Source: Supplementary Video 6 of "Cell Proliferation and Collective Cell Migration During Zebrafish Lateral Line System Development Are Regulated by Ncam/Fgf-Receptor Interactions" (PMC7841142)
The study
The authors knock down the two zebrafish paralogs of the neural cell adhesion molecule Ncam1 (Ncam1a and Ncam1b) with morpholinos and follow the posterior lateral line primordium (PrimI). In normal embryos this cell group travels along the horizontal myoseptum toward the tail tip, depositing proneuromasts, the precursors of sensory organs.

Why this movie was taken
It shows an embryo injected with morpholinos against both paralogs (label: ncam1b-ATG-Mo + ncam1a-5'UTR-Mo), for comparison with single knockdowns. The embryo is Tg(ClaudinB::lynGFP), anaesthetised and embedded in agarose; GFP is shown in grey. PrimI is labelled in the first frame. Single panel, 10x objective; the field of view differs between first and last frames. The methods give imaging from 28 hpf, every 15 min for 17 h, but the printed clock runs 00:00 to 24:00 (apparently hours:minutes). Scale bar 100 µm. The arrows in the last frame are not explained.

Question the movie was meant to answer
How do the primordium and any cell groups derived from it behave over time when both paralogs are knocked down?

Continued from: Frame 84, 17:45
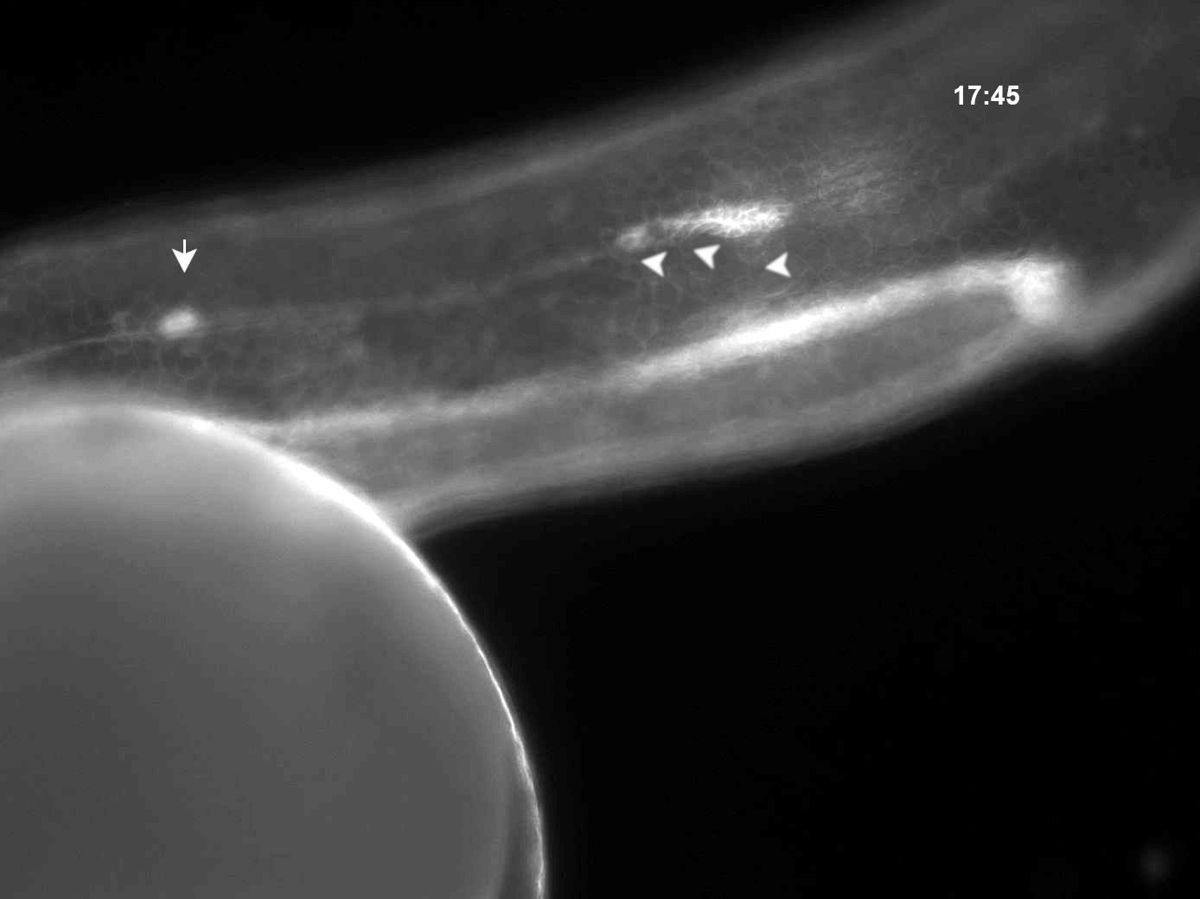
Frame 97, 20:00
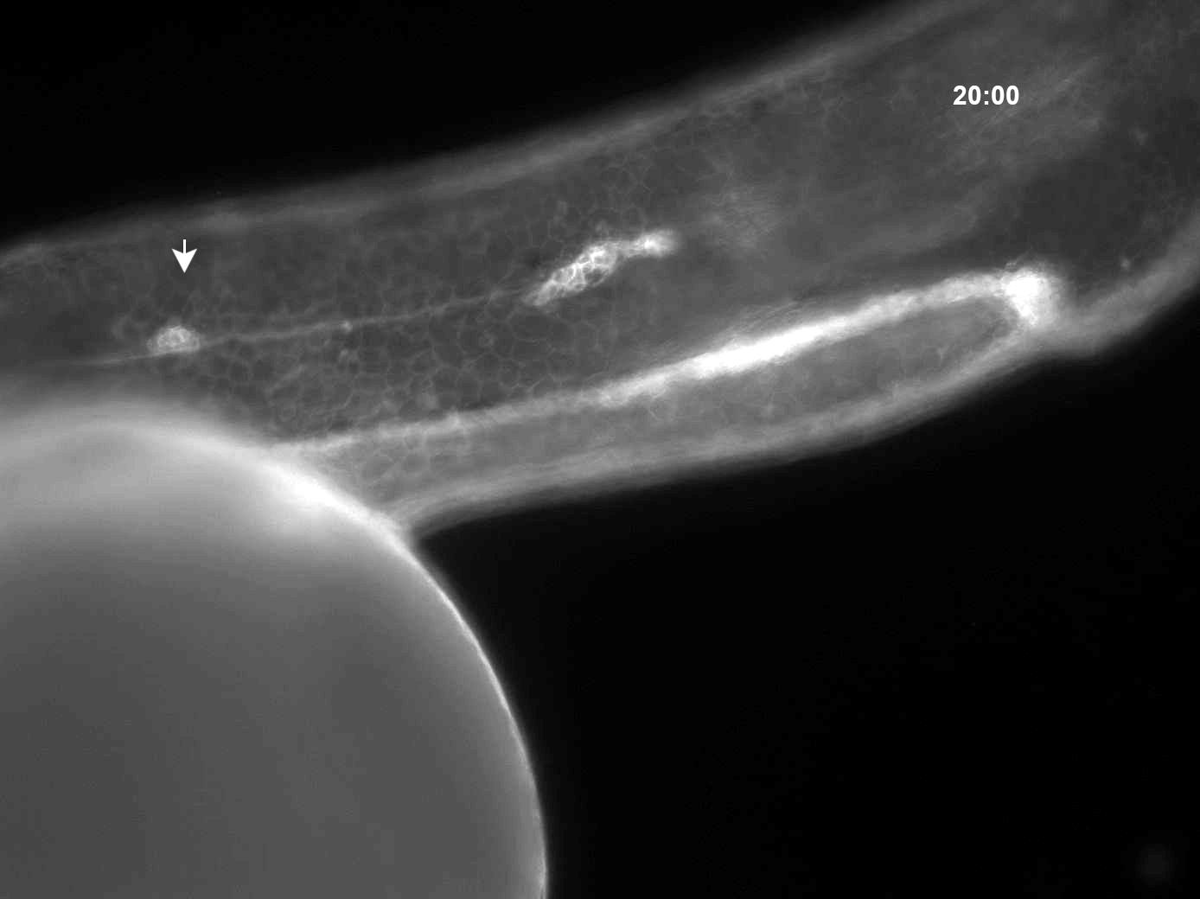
PrimI sustains its reversal, showing a stable headward polarity rather than a brief recoil. Its tailward end, now the rear, retreats steadily by roughly 80 µm, while the cloaca hardly shifts. The headward end moves less evenly: it slows from 18:15 to 19:30 as the small lobe bends ventrally and is taken back into a broader front, then extends as a narrow point by 20:00. The lobe was therefore not a second proneuromast.

The bulk of the cluster now lies headward, with a thin tail behind, and its new tip follows the strand linking it to the first knot. Probably the cells turned collectively and still use the Cxcl12a path or that strand as substrate. The authors call this continuous tumbling; the repeated reshaping fits, but individual cells cannot be followed.

The knot stays put. The defocused glow appears to split, its farther part advancing tailward, possibly as the opposite primordium leaves a group behind.

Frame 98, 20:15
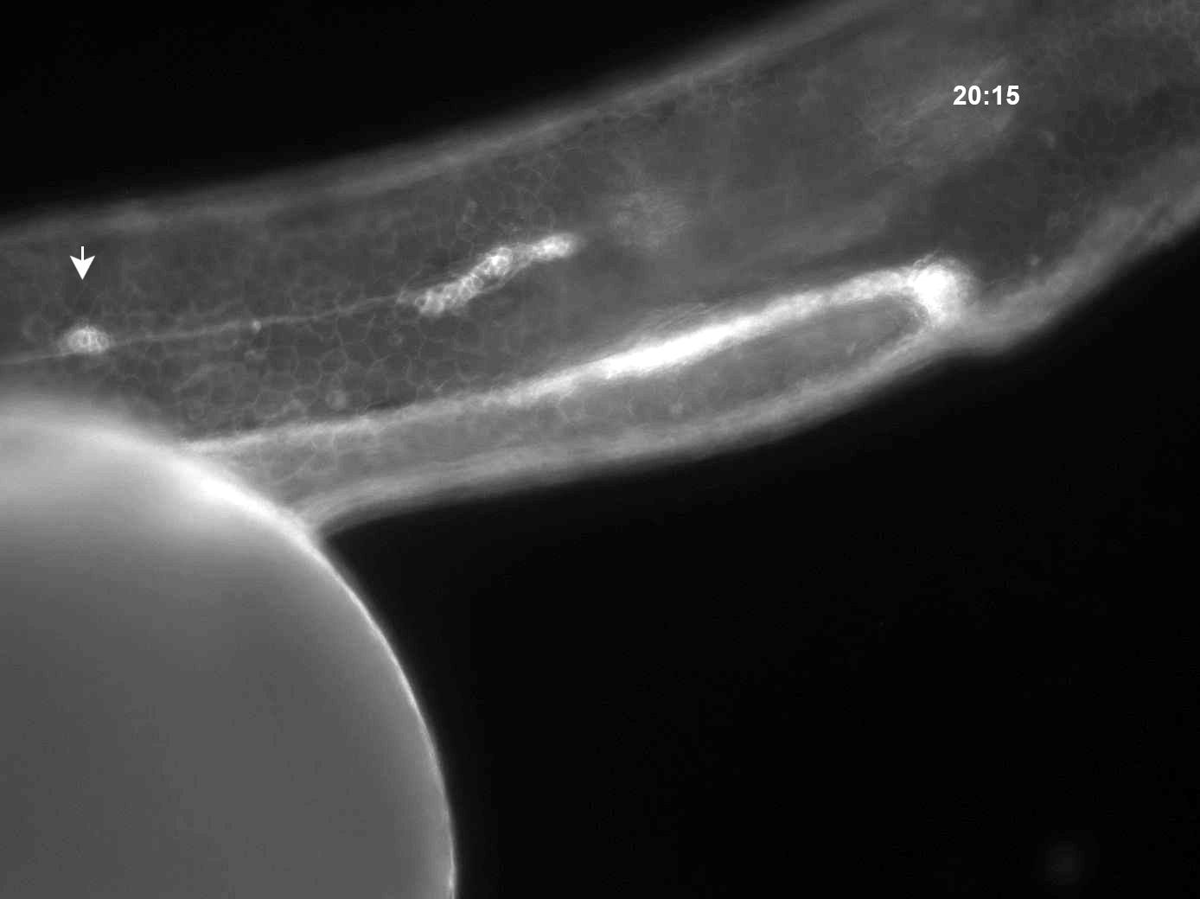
The field was moved again between these frames, so most of the apparent displacement is not biological: the yolk notch, cloaca and first deposited knot all shift together. Measured against them, PrimI creeps only slightly farther headward, by roughly 10–15 µm at its headward end and less at the other. Its shape is little changed, a broad headward body with a narrow tail, so the reversed polarity persists without another turn in this interval.

The knot has no measurable motion of its own, which reinforces that its cells have stopped migrating while PrimI remains mobile. A few membrane outlines are resolved in it, but too few to show a mature rosette. The thin strand still joins it to PrimI, and a small bright spot along that strand also keeps its place, possibly an interneuromast cell. PrimI therefore continues toward tissue it has already crossed, probably using the strand or remaining Cxcl12a as its path. No second proneuromast has separated.

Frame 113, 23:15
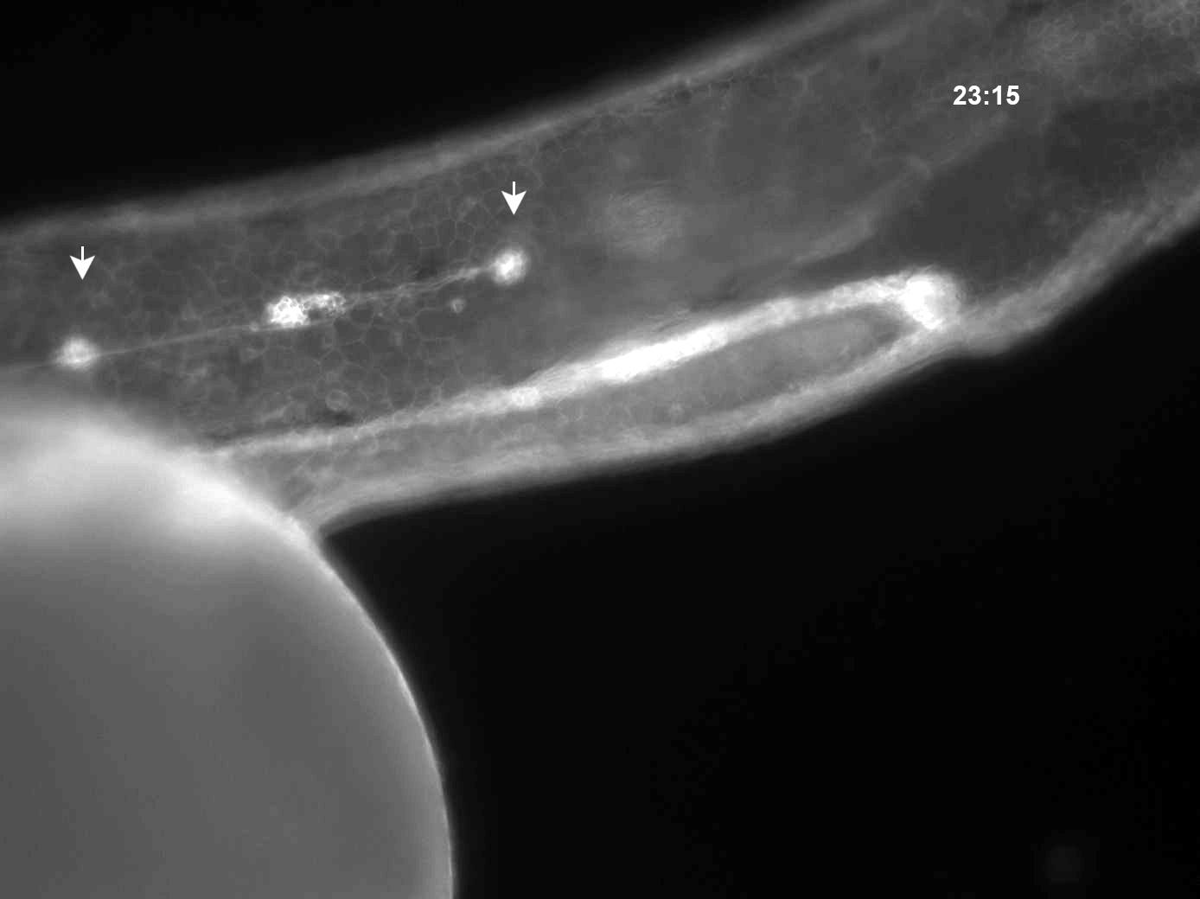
PrimI deposits a second cell group while migrating headward, so the double knockdown has not abolished deposition, but the sequence now runs in the wrong direction along the body. By 21:00 the headward lobe has bent dorsally and surged away, thinning the middle of the cluster. The tailward end, now the rear, rounds up where the authors mark proneuromast deposition at 21:15. By 22:00 it has almost stopped relative to the cloaca and stays compact, joined to PrimI by a stretched strand, probably of interneuromast cells.

Deposition is still from the trailing end: those cells slow while the others pull on. If PrimI turned by a U-turn led by its original front, the deposited cells are the original rear and its front-rear organisation never changed; if it re-polarised inside the ball, former leaders may have been left. The frames cannot tell. Simple tearing of a weakly cohesive cluster would look similar, and defocus hides any rosette in the new knot.

After 22:00 PrimI hardly advances along its strand toward the first knot and gathers into a headward ball with a short tail. It is roughly half its 20:15 length, probably because cells were left in the knot and strand, as well as through compaction.

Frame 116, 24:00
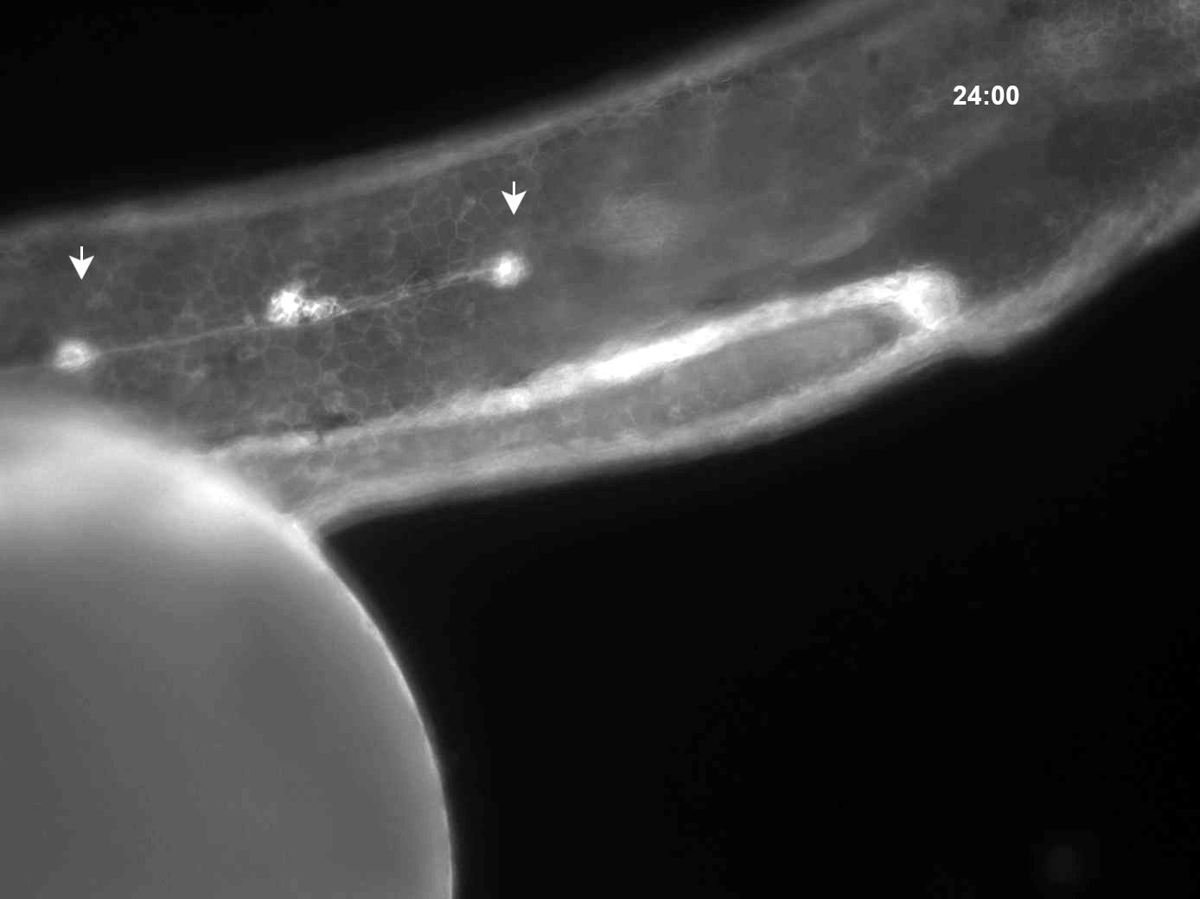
PrimI ends the movie stalled between its two deposited groups, still reshaping but making no measurable net progress toward either. Its headward ball swings gradually dorsal of the strand and sends out a ragged dorsal bulge by 24:00, while the short tail settles back onto the line. Motility therefore persists without a stable direction, probably because no set of leading cells holds traction along the path, though altered Cxcl12a cues could look similar.

Both knots stay compact and fixed relative to the yolk and cloaca. The unexplained arrows point to them, presumably as the deposited proneuromasts. The strand still links both, passing just ventral to the ball, consistent with interneuromast cells.

Overall, this double-knockdown embryo retains migration and deposition, but it deposits only two groups and PrimI never reaches the cloacal level. The control-morpholino embryo of this series, starting from a similar level, had left four groups in a straight row by 13:00. Weakened adhesion or altered Fgf signalling could explain the difference; single embryos cannot separate these or exclude nonspecific morpholino effects.

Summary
PrimI is an epithelial cluster that normally combines tailward chemokine-guided migration (Cxcr4b/Cxcl12a) with Fgf-dependent assembly of rosettes, which slow at the rear and become proneuromasts. In this double-knockdown embryo, these behaviours persist but lose their order. From 00:00 to 04:00 PrimI migrates tailward, and a rear group that appears to separate around 02:30 keeps moving and catches up again. After a stall, the front surges from 06:30 to 07:45; the rear group slows and settles as a small knot by about 08:30. PrimI then advances in pulses, bends dorsally from 08:45, tumbles, surges again after 12:00 and leaves its path ventrally at 13:45. Its front curls under the body, it rounds up by 15:15, and from about 16:00 it runs headward through 20:00. Around 21:00–22:00 its trailing, tailward end stays behind as a second knot. By 24:00 PrimI is stalled between the two knots, which a thin strand joins. Motility therefore survives, while stable direction does not, probably because leading cells fail to keep a coordinated course.

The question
Largely, for this embryo. With both paralogs targeted, PrimI still migrates, but it strays twice (08:45, 13:45), reverses (16:00–20:00) and never reaches the cloacal level. It deposits only two groups: the first late, settled by 08:30, and the second during headward movement (21:15–22:00). Both then stay compact and keep their place in the flank; the first drifts slightly headward against the yolk, together with the skin beside it. A control-morpholino embryo of the series, starting from a similar level, settles its first group by about 05:00 and has four in a straight row by 13:00. It too lets its first group glide after separating and stalls once in a rounded shape, so those features alone are not defects; the closing gap, the straying and the reversal are. Among the single-knockdown embryos examined, the ncam1a one stays on line and deposits three groups by 17:00, and an ncam1b one leaves its path ventrally and later turns tailward again. Loss of the straight course is thus already possible with ncam1b knockdown; I saw sustained headward migration only here. The cause is not shown: knockdown is not measured, nonspecific morpholino effects remain possible, each condition is one or two embryos, and the clock disagrees with the methods. Rosettes and individual cells cannot be followed, so weakened adhesion, altered Fgf signalling and disturbed chemokine cues cannot be separated.

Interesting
1. The second group is left at the tailward end after PrimI reverses. The front curls ventrally before the reversal, as in U-turns described when the Cxcl12a trail is interrupted, where the leading region stays in front (PMC1847803). If so, the original rear was deposited and polarity never changed; if polarity re-formed inside the ball, former leaders were. A weak cluster could also simply tear. I am confident of the sequence, not the mechanism. Photoconverting the original leaders while imaging Wnt and Fgf reporters would decide.

2. A defocused glow, probably the opposite primordium, passes PrimI tailward around 17:45. Failure may therefore be local or vary between sides. I am moderately sure at best. Confocal imaging of both flanks, with Cxcl12a staining and Ncam1 protein measurement, would test this.

3. Reversed PrimI follows the strand it left behind, but its ball sits dorsal to it at 24:00. The strand, probably interneuromast cells perhaps alongside the lateral line nerve, could guide or tether it; remaining Cxcl12a could do the same. The alignment is clear and its role speculative. Cutting the strand ahead of a reversing primordium, with nerve labelling and a Cxcl12a-signalling sensor, would separate these.

